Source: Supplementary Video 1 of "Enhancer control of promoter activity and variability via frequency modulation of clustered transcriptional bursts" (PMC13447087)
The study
The authors use mouse embryonic stem cells carrying a reporter transgene, driven by the Sox2 promoter, in a chromosome region without other active enhancers or promoters. The Sox2 control region (SCR) enhancer is moved to different positions around it, giving clonal lines that differ in enhancer-promoter distance. They film transcription in single living cells and ask what this distance does to it.

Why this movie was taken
It is an example recording of clone 5G7, with the enhancer 5 kb from the promoter. The transgene's RNA carries 24 MS2 stem-loops, bound by MCP-HaloTag labelled with a Janelia Fluor 549 ligand (shown in grey). Unbound MCP-HaloTag gives the diffuse nuclear signal; a site of active transcription is detected as a small, diffraction-limited bright spot. Single panel, maximum projection of a 10 µm z stack (planes 300 nm apart), oblique illumination. Stacks were acquired every 30 s; the printed clock (h:min:s) runs from 0 to 4 h 23 min, and some file frames may be duplicates. Scale bar 10 µm.

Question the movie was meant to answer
When is the transgene transcribed in individual cells, and how does this vary over time and between cells?

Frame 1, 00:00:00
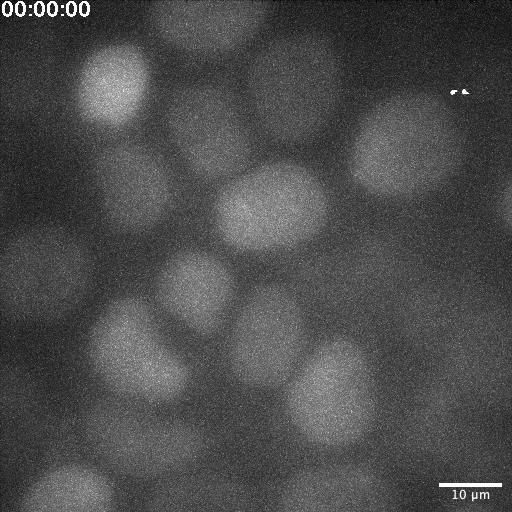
These mouse embryonic stem cells each carry a Sox2-promoter transgene with the SCR enhancer placed 5 kb away, in a region without other active enhancers or promoters, so this one pairing should largely set when the gene fires. As RNA polymerase II transcribes the transgene, each nascent RNA folds 24 MS2 loops that capture MCP-HaloTag. Several RNAs held at one locus would concentrate the label into a spot, which fades once they are released and no new polymerases start. Mammalian promoters usually work this way in bursts, with polymerases loaded in clusters between silent periods. The recording asks when bursts come, how long they last and how much cells differ with the enhancer this close.

At the start, the cells sit packed together with rounded or oval interphase nuclei filled by unbound MCP. Nuclei differ several-fold in brightness, which probably reflects how much MCP each cell holds, plus some difference in depth, and not transgene output. I see no convincing transcription site in any nucleus, including the four or so in the close-up, so the transgene is silent or below detection here. The intense paired specks by the large nucleus at upper right lie at or outside its edge, so they are not counted as transcription.

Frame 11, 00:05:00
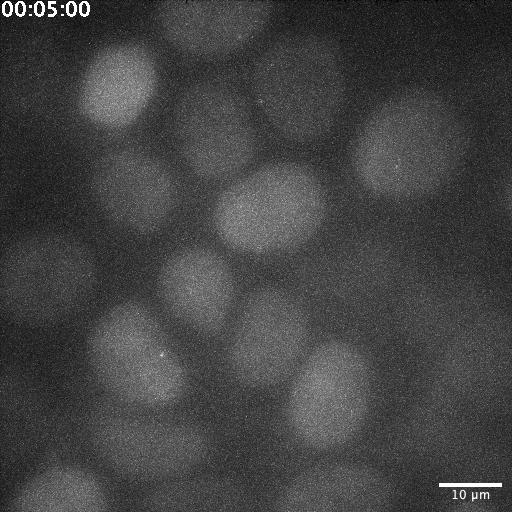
The transgene has started firing in a few cells, at separate times, as expected if each locus starts bursts independently. The central large nucleus lights up first: a faint point of MCP near its lower edge at about 1:30 is clear at 2:30, dims by 3:30 and is almost lost by 5:00. The smaller nucleus below it shows a spot at 2:30, weak at 3:30 and gone by 4:00. The notched nucleus next to that one was dark until its spot appeared by 3:30, and it is still transcribing at 5:00.

Probably a short run of polymerases makes enough MS2 RNA to rise above free MCP, and the spot fades as transcripts are released without replacement, though weak continuing transcription could hide below detection. Most neighbours, including the brightest nucleus, stay dark, so MCP level does not predict firing. Faint points in the large right-hand nucleus and a few others need confirmation. The paired specks vanished within a minute, consistent with non-transcriptional signal.

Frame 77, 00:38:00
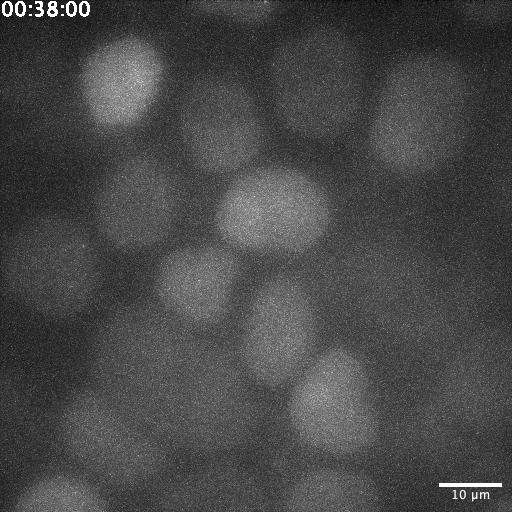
Transgene firing has spread to many of the cells, as intermittent bursts that come at different times. The upper-left, most MCP-rich nucleus fires from about 9:00 to 15:00, its spot dipping and returning at one place, so abundant free MCP does not keep a cell from showing bursts. The central nucleus flickers near its lower edge between 10:30 and 17:00, suggesting renewed firing at the same locus. The small nucleus below it, active earlier, fires again from about 21:00 to 30:00 with one dip. The large right-hand nucleus has a clear spot at 20:30–22:30, supporting the earlier faint point as real transcription. The leftmost dim nucleus fires near its right edge at 16:00–22:30 and again at 35:00–38:00, probably from one locus. Dips inside these episodes could be gaps between small polymerase clusters, or longer bursts crossing the detection limit.

The notched cell has entered mitosis. Its burst ended by about 6:30, well before any mitotic shutdown of transcription. Its nucleus is still compact at 31:00, but by 32:30 the boundary has dissolved and MCP fills a broad, dim, cell-sized area that persists at 38:00. The nuclear envelope has probably broken down, diluting free MCP into the cytoplasm. Drifting out of focus would explain this less well, given the projection and the enlarged area.

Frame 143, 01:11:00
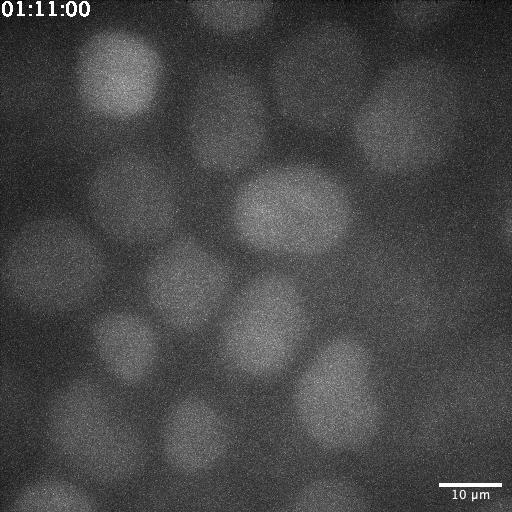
The dividing cell has finished mitosis and rebuilt two nuclei, confirming that its earlier loss of outline was envelope breakdown. MCP stays spread through the cell until about 55:30, when the cell lengthens. Two faint patches gather at its opposite ends by 58:30, and within a few minutes they are compact nuclei, about 19 µm apart at 1:11:00. Envelopes have probably re-formed around separated chromosomes, with nuclear import concentrating MCP again. The cell thus lacked a working nuclear barrier for roughly 26 min. Neither daughter shows a transcription site yet, which could mean post-mitotic silence or simply the usual gap between bursts.

Interphase cells keep firing in short, separate bursts. The large right-hand nucleus has a point at 42:30–43:00, the nucleus just above the central one at 54:30–56:30, and the dim nucleus left of centre at 58:30–1:01:00. The dim nucleus near the top of the field is the most persistent, with its spot clear at 1:03:30, 1:06:30 and 1:09:00 and lost in between, so one locus is probably re-firing every few minutes. The small nucleus below the central one gives only weak points around 1:01:00. At 1:11:00 itself no site is convincing. The intense speck at the lower-left nucleus's edge at 43:30 is present in one stack only and is not counted.

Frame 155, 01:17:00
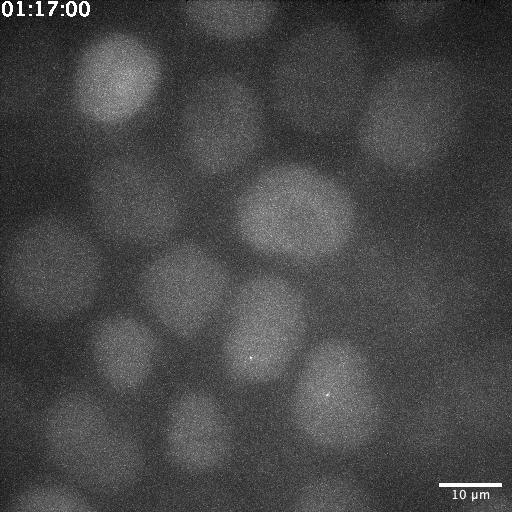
Transcription is passing quickly between interphase cells. The small nucleus left of the oval one has a point at 1:12:00–1:12:30 that is lost by 1:13:00, and the nucleus just above the central one has one at 1:12:30, fading by 1:13:30. Such brief signals probably come from only a few polymerases.

Two adjacent cells then switch on. The nucleus at lower right shows a possible MCP point at 1:14:00, a faint one at 1:16:00 and a clear one at 1:17:00, so nascent RNA is probably building up as successive polymerases fill the transgene. Its upper-left neighbour, the oval nucleus below the central one, shows no spot at 1:16:00 but has a sharp one near its lower end at 1:17:00. That rise within a minute suggests several polymerases started close together, although a locus moving into the imaged depth remains possible. Diffuse MCP barely changes in either nucleus, so the spots reflect local RNA accumulation rather than more label. Their differing onsets fit independent firing, and adjacency alone is weak evidence for coordination.

The two daughter nuclei remain without a detectable site, so post-mitotic silence and an ordinary gap still cannot be separated.

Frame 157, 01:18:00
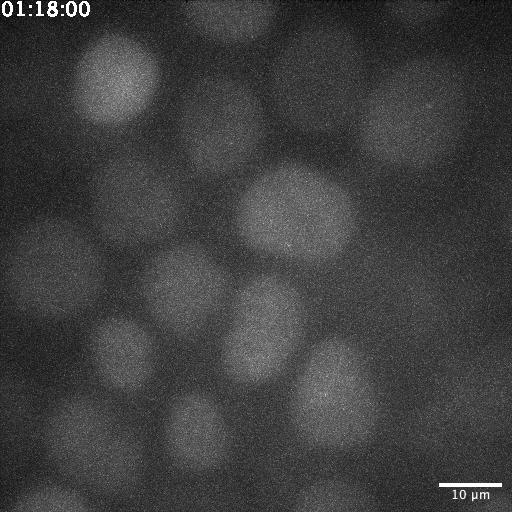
The central cell's transgene fires again: no spot is visible at 1:17:00, but a clear MCP point stands near the nucleus's lower edge at 1:17:30. It lies where the spots at 1:30 and 10:30 were, supporting repeated bursts from one locus separated by silence. Three neighbouring cells are therefore transcribing at once, with staggered onsets that still fit independent firing.

By 1:18:00 the oval nucleus has lost its spot, and those in the central and lower-right nuclei are much weaker. A few polymerases finishing together could release enough MS2 RNA to end a spot within 30 s, leaving the oval cell's burst visible for under two minutes. However, independent loci rarely fade in step, so a brief focus shift or blur may have weakened all three; whether they recover next will tell. The large right-hand nucleus gains only a faint point, which needs confirmation.

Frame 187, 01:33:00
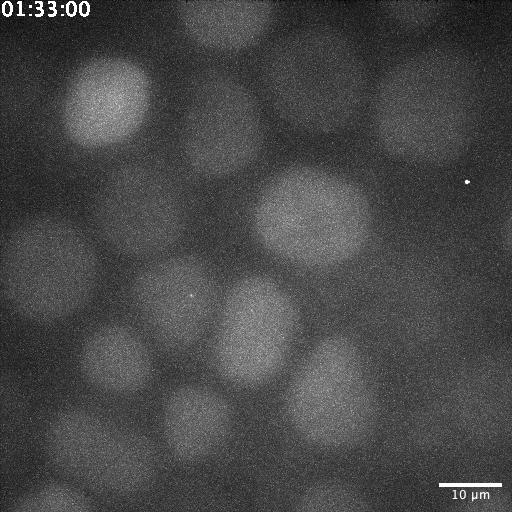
The burst cluster has ended and firing has moved to other cells. The central and oval nuclei show no MCP spot from 1:20:30 onward, which favours real transcript release over the brief focus shift I raised, at least for these two. The lower-right nucleus is dark for about six minutes, then fires strongly from 1:24:00 to 1:27:00, rising within a minute and fading more slowly, with a weaker point at 1:32:30. Its transgene has probably fired again after gaps of only minutes, far shorter than the gaps seen in the central cell.

The leftmost nucleus has a spot near its left edge, seen on and off from 1:24:30 to 1:31:00. Its earlier bursts stood near the right edge and were equally convincing, so the nucleus has probably turned between them, unless a second, unexpected site is active.

By 1:33:00 the small nucleus left of the oval one has a clear spot, another burst in a cell that was already firing in the first minutes of the recording.

Neither daughter nucleus shows a site, and the upper-left, most MCP-rich nucleus shows none in this interval. The intense new speck lies outside any visible nucleus, so it is not counted as transcription.

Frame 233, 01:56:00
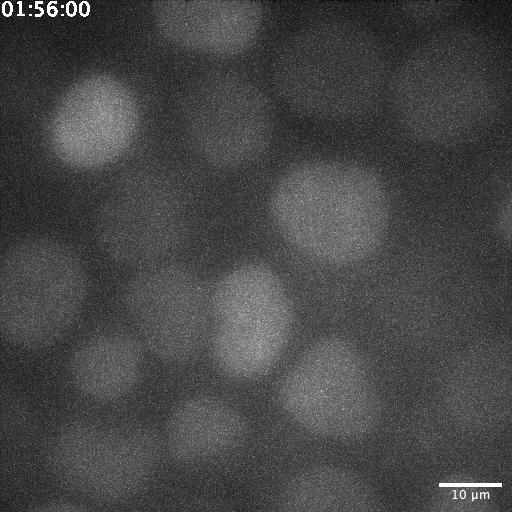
The lower-right nucleus is the most regularly active cell of this interval, with its transgene switching repeatedly between firing and silence. Its MCP spot is clear from 1:39:30, flickers until about 1:45:00, is lost for some four minutes, and returns at 1:49:30–1:52:00 and 1:54:00–1:55:30 before fading at 1:56:00. With its earlier bursts, this gives returns to activity within about 2–8 minutes, perhaps because its promoter stays in a permissive state between polymerase clusters. Weak transcription below detection could also join some of these episodes.

Other cells fire more sparsely. The small nucleus left of the oval one has lost its spot by 1:34:00, so that burst lasted about a minute. The dim nucleus near the top of the field builds an intense spot from faint points near 1:42:00 to a peak at 1:45:00–1:46:00, lost by 1:49:00. The nucleus just above the central one has only isolated points at 1:46:30 and 1:51:30. The lowermost nucleus, cut by the field edge, fires from 1:42:00 to 1:44:30 and is dark at 1:45:00.

The central nucleus shows no convincing site, and the oval and upper-left nuclei only doubtful points. Both daughters remain dark nearly an hour after rebuilding nuclei, while some interphase cells also stay silent this long.

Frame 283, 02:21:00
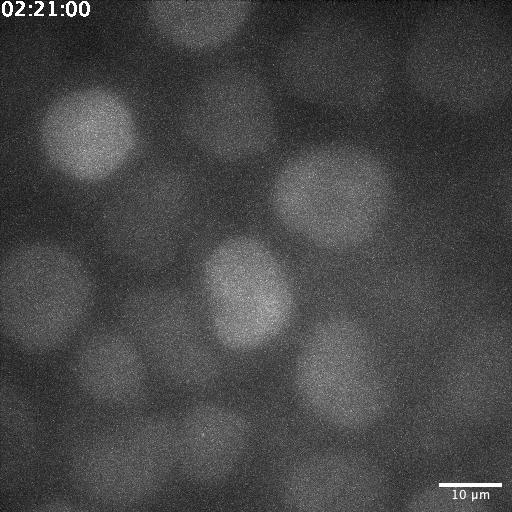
One of the two daughter cells from the earlier mitosis has probably started transcribing its transgene. The daughter nearer the bottom of the field shows a small, sharp MCP point inside its nucleus at 2:21:00 and none just before, roughly 80 minutes after the nuclei re-formed. If the point persists, the transgene and its SCR enhancer have come through division able to fire again. The sister remains dark, which fits independent, random restart, though one point in one view cannot rule out noise or show when post-mitotic silence ended.

The lower-right cell has lost its 1:56:00 point and shows at most a faint one at about 2:02:00, with no clear site afterwards. Its run of closely spaced bursts has therefore probably given way to a longer quiet period, suggesting that its permissive state is itself temporary.

Other cells fire only briefly. The oval nucleus has a weak spot near its lower end at 2:02:00–2:02:30, where its 1:17:00 burst stood, so the same locus probably fired again after about 45 minutes. The small nucleus to its left has a point at 2:09:30–2:10:00, and the dim nucleus near the top one at 2:15:30. The central and upper-left nuclei show no convincing site. Their diffuse MCP persists, so label loss is unlikely to explain this silence.

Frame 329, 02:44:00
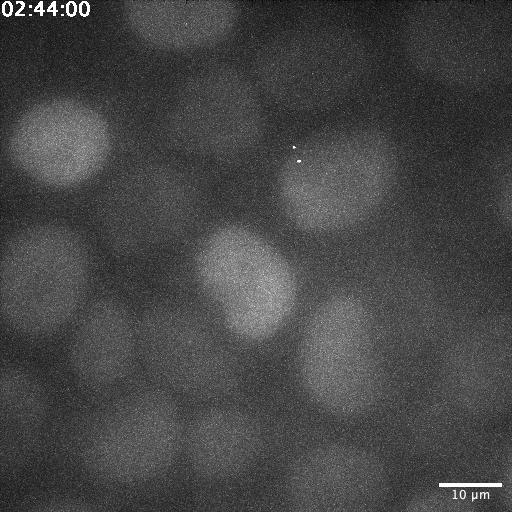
The daughter cell nearer the bottom of the field has restarted its transgene after division. The MCP point of 2:21:00 is stronger at 2:21:30 and gone within a minute, and a second point stands in the nucleus at 2:36:00–2:36:30, also lost by 2:37:30. Two bursts of about a minute, some 15 minutes apart, make noise unlikely. The sister still shows no site more than 100 minutes after nuclear rebuilding, so two cells born together seem to restart at different times.

The small nucleus beside the oval one, which has grown dimmer, becomes much more active. Its spot is present in most stacks from 2:23:00 to 2:26:00, returns at 2:29:30–2:30:30 and reappears weakly around 2:35:00–2:37:00, so one locus is probably re-firing every few minutes.

The central nucleus has a spot near its lower edge from 2:31:00 to 2:32:30, at its earlier locus position, so it has fired another short burst after a silence of over an hour. The leftmost nucleus has a small point near its lower edge at 2:30:30–2:31:00. The lower-right cell shows no clear site, extending its quiet period to nearly 50 minutes, and the upper-left and oval nuclei are also dark.

The intense specks at 2:40:00 and 2:44:00 each appear in a single stack, outside or at the edge of nuclei, and are not counted.

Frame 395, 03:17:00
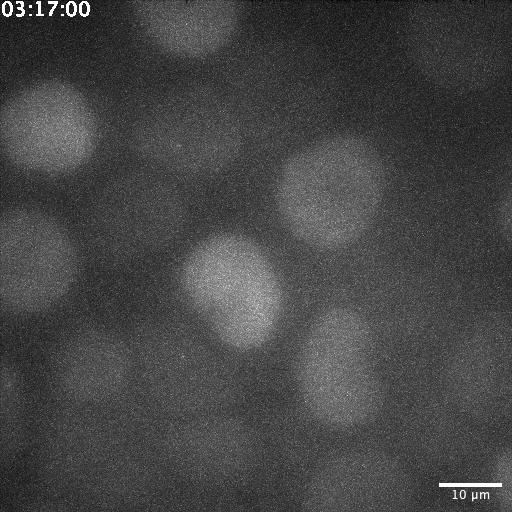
The small, now dim nucleus below and left of the bean-shaped one is in the most sustained firing phase of any cell so far. Its MCP spot reappears by 2:51:00, is present in nearly every stack from 2:54:00 to 3:03:00, and then flickers at nearly the same place until 3:17:00. New polymerases probably keep starting before earlier transcripts leave, in contrast to its earlier minute-long bursts. The lower-right cell, to the right, has ended a quiet period of about 50 minutes: its spot returns at 2:45:30–2:46:30, 2:59:30–3:00:30 and 3:08:30–3:10:00, each time briefly. The nucleus above the upper end of the bean gains a point at 3:17:00 that needs confirmation. The bean-shaped nucleus, formerly the oval one and now the brightest, shows no site.

Two other cells have probably entered mitosis. The dim nucleus near the top loses its outline between 2:46:00 and 2:47:30, leaving MCP spread over a broad, cell-sized area that is still visible at 3:17:00, so the cell has not simply left the imaged depth. A lower-left nucleus does the same between 3:08:30 and 3:11:00. Each envelope seems to have given way within about two minutes, as in the earlier division; re-forming paired nuclei would settle both cases.

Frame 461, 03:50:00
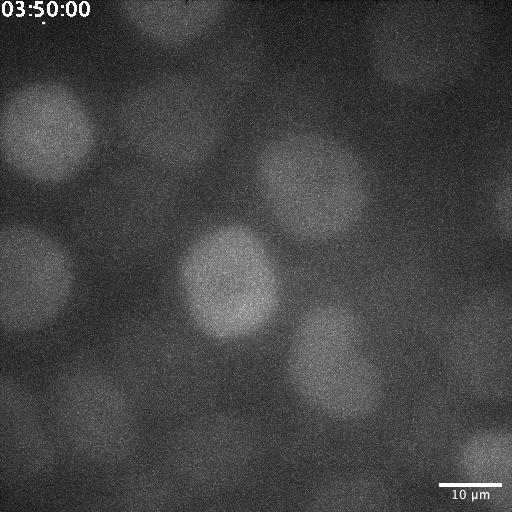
Several loci fire during this interval. The upper-left nucleus has a clear MCP spot from 3:29:00 to 3:30:00, its first convincing burst in about three hours, so its long silence was not permanent repression. The lower-right nucleus fires over the same minutes, 3:28:30–3:30:00. That overlap between separated cells is probably chance, since their other bursts do not coincide. The small dim nucleus beside the brightest one flickers on until about 3:30:30, ending some 40 minutes of nearly unbroken activity, with a further point at 3:45:00. The nucleus above the brightest one confirms its earlier point at 3:19:30 and fires again at 3:33:30–3:35:00. The brightest nucleus loses its notch and becomes a smoother oval by 3:50:00, through reshaping or turning, yet shows no site.

The lower-left mitotic cell has probably divided. From about 3:38:30 its diffuse MCP shrinks into a compact patch near the field edge, while the small nucleus at the opposite side brightens, perhaps because the second daughter overlies it. Its barrier was thus lost for about 30 minutes, close to the earlier division. The upper cell is still without nuclei after an hour, but by 3:49:00 its MCP draws out toward two ends, suggesting that its chromosomes have finally separated. That mitosis is unusually slow, perhaps from a spindle delay or light stress.

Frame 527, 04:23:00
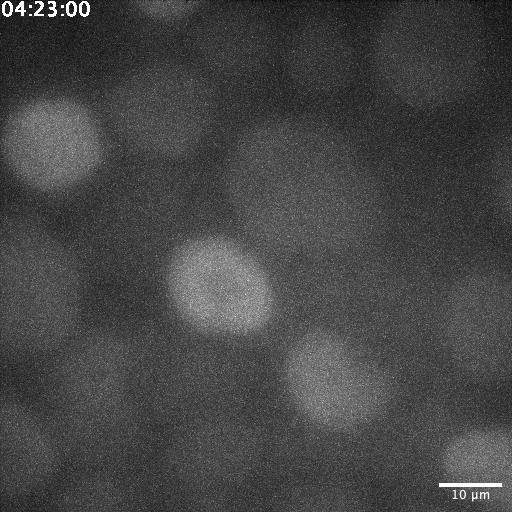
The slow mitosis near the top of the field is complete: two small nuclei gather MCP from about 3:53:00 and are compact by 3:57:00–4:00:00. That cell lacked a nuclear barrier for roughly 70 minutes, against less than half that in the first division. Two more interphase cells have probably entered mitosis. The nucleus at the left edge loses its boundary between about 4:13:30 and 4:15:30. The large central nucleus beside the brightest one follows between 4:16:00 and 4:18:00, with MCP falling where the nucleus was as it rises just outside. Each envelope has probably broken down within minutes, releasing free MCP into the cytoplasm. A focus shift fits poorly because neighbouring nuclei stay sharp, but the recording ends before daughters could confirm division.

Other cells keep firing to the end. The lower-right nucleus has one of its strongest bursts at 3:56:00–3:58:00. The upper-left nucleus fires at 4:05:30–4:07:00 and again at 4:18:00–4:18:30, when the nucleus to its right also shows a spot. A nucleus at the lower-right corner shows spots at 4:03:30 and 4:20:00. Neither cell entering mitosis shows a convincing site in this interval. The many intense specks at 4:06:30 exist in one stack only and are not transcription.

The brightest nucleus has shown no site for over two hours, while others fired repeatedly. Even with the enhancer 5 kb away, visible firing is intermittent and uneven between cells.

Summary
In each cell, the SCR 5 kb away helps the Sox2 promoter load RNA polymerase II. Nascent MS2 RNA gathers MCP into a spot at the locus, which fades as transcripts leave. All loci began silent or undetectable. Three cells fired by 3:30, and most of the tracked nuclei fired at some time in the recording, in spots usually lasting from half a minute to several minutes. The central cell fired at 1:30, on and off from 10:30 to 17:00, at 1:17:30 and at 2:31:00, always near its lower edge. The lower-right cell fired repeatedly from about 1:14 to 1:56, was quiet for some 50 minutes, then fired in scattered bursts until 3:58. The small nucleus between them and the left side fired in short bursts at first, then almost continuously from 2:51 to 3:30. The upper-left nucleus fired at 9:00–15:00, 3:29:00, 4:05:30 and 4:18:00. One cell lost its nuclear envelope by 32:30 and rebuilt two nuclei near 1:00:00, and one daughter fired at 2:21:00 and 2:36:00. Two more cells went through mitosis, one with clear daughters from 3:53:00 and one probably dividing near 3:40:00. By 4:18:00 two others, including the central one, had apparently lost their envelopes. The oval nucleus that fired at 1:17:00 gains MCP and becomes the bean-shaped, brightest one.

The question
The movie answers much of it for this clone. Transcription comes in short, intermittent episodes, at different times in different cells, and no shared rhythm is evident. Activity also differs widely: a spot is detectable in about 16% of stacks in the lower-right cell after 1:00, in about a third in the small nucleus from 2:05 to 4:10, and in only about 1% in the oval nucleus after 1:56. For comparison, endogenous Sox2 with an MS2 tag spent about 4% of the time in a detectable burst in mouse embryonic stem cells (PMC6534382), though detection limits differ. Weak firing may be hidden, dips within an episode may be real gaps or dimming, and a projection can overlay neighbouring cells, so these figures are rough. One clone cannot show the effect of distance. The companion recording with the enhancer at −149 kb shows fewer spot episodes by the same search, about 30 against 90, but one field of each clone is only suggestive.

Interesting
First, bursts cluster in time. The lower-right cell fires every few minutes for about 40 minutes and then pauses for about 50, and the small nucleus passes from isolated bursts to some 40 minutes of near-continuous firing. A slower permissive state, perhaps involving enhancer contact or bound factors, could gate faster bursts. Confidence is moderate, because two cells show it but chance can also produce clusters. Fitting on and off times from many full-rate tracks, with and without the SCR, would test this.

Second, one daughter restarted about 80 minutes after nuclear rebuilding while its sister showed no spot for at least two and a half hours. Mouse embryonic stem cells as a population reactivate transcription quickly after mitosis (PMC9827546), so the delay may be the random wait of a bursting gene, or regulatory factors may be inherited unequally. Confidence is low, with one pair. Many sister pairs should be compared with unrelated cells of matched age.

Third, long silence does not mean a dead locus. The upper-left nucleus, rich in MCP, showed no convincing spot for about three hours between bursts and then fired three times within an hour. Its promoter may have switched slowly between repressed and permissive states, or weak bursts may have been hidden by bright free MCP. I am confident of the late bursts but unsure of the cause. Labelling the locus, with MS2 RNA FISH after filming, would separate these.

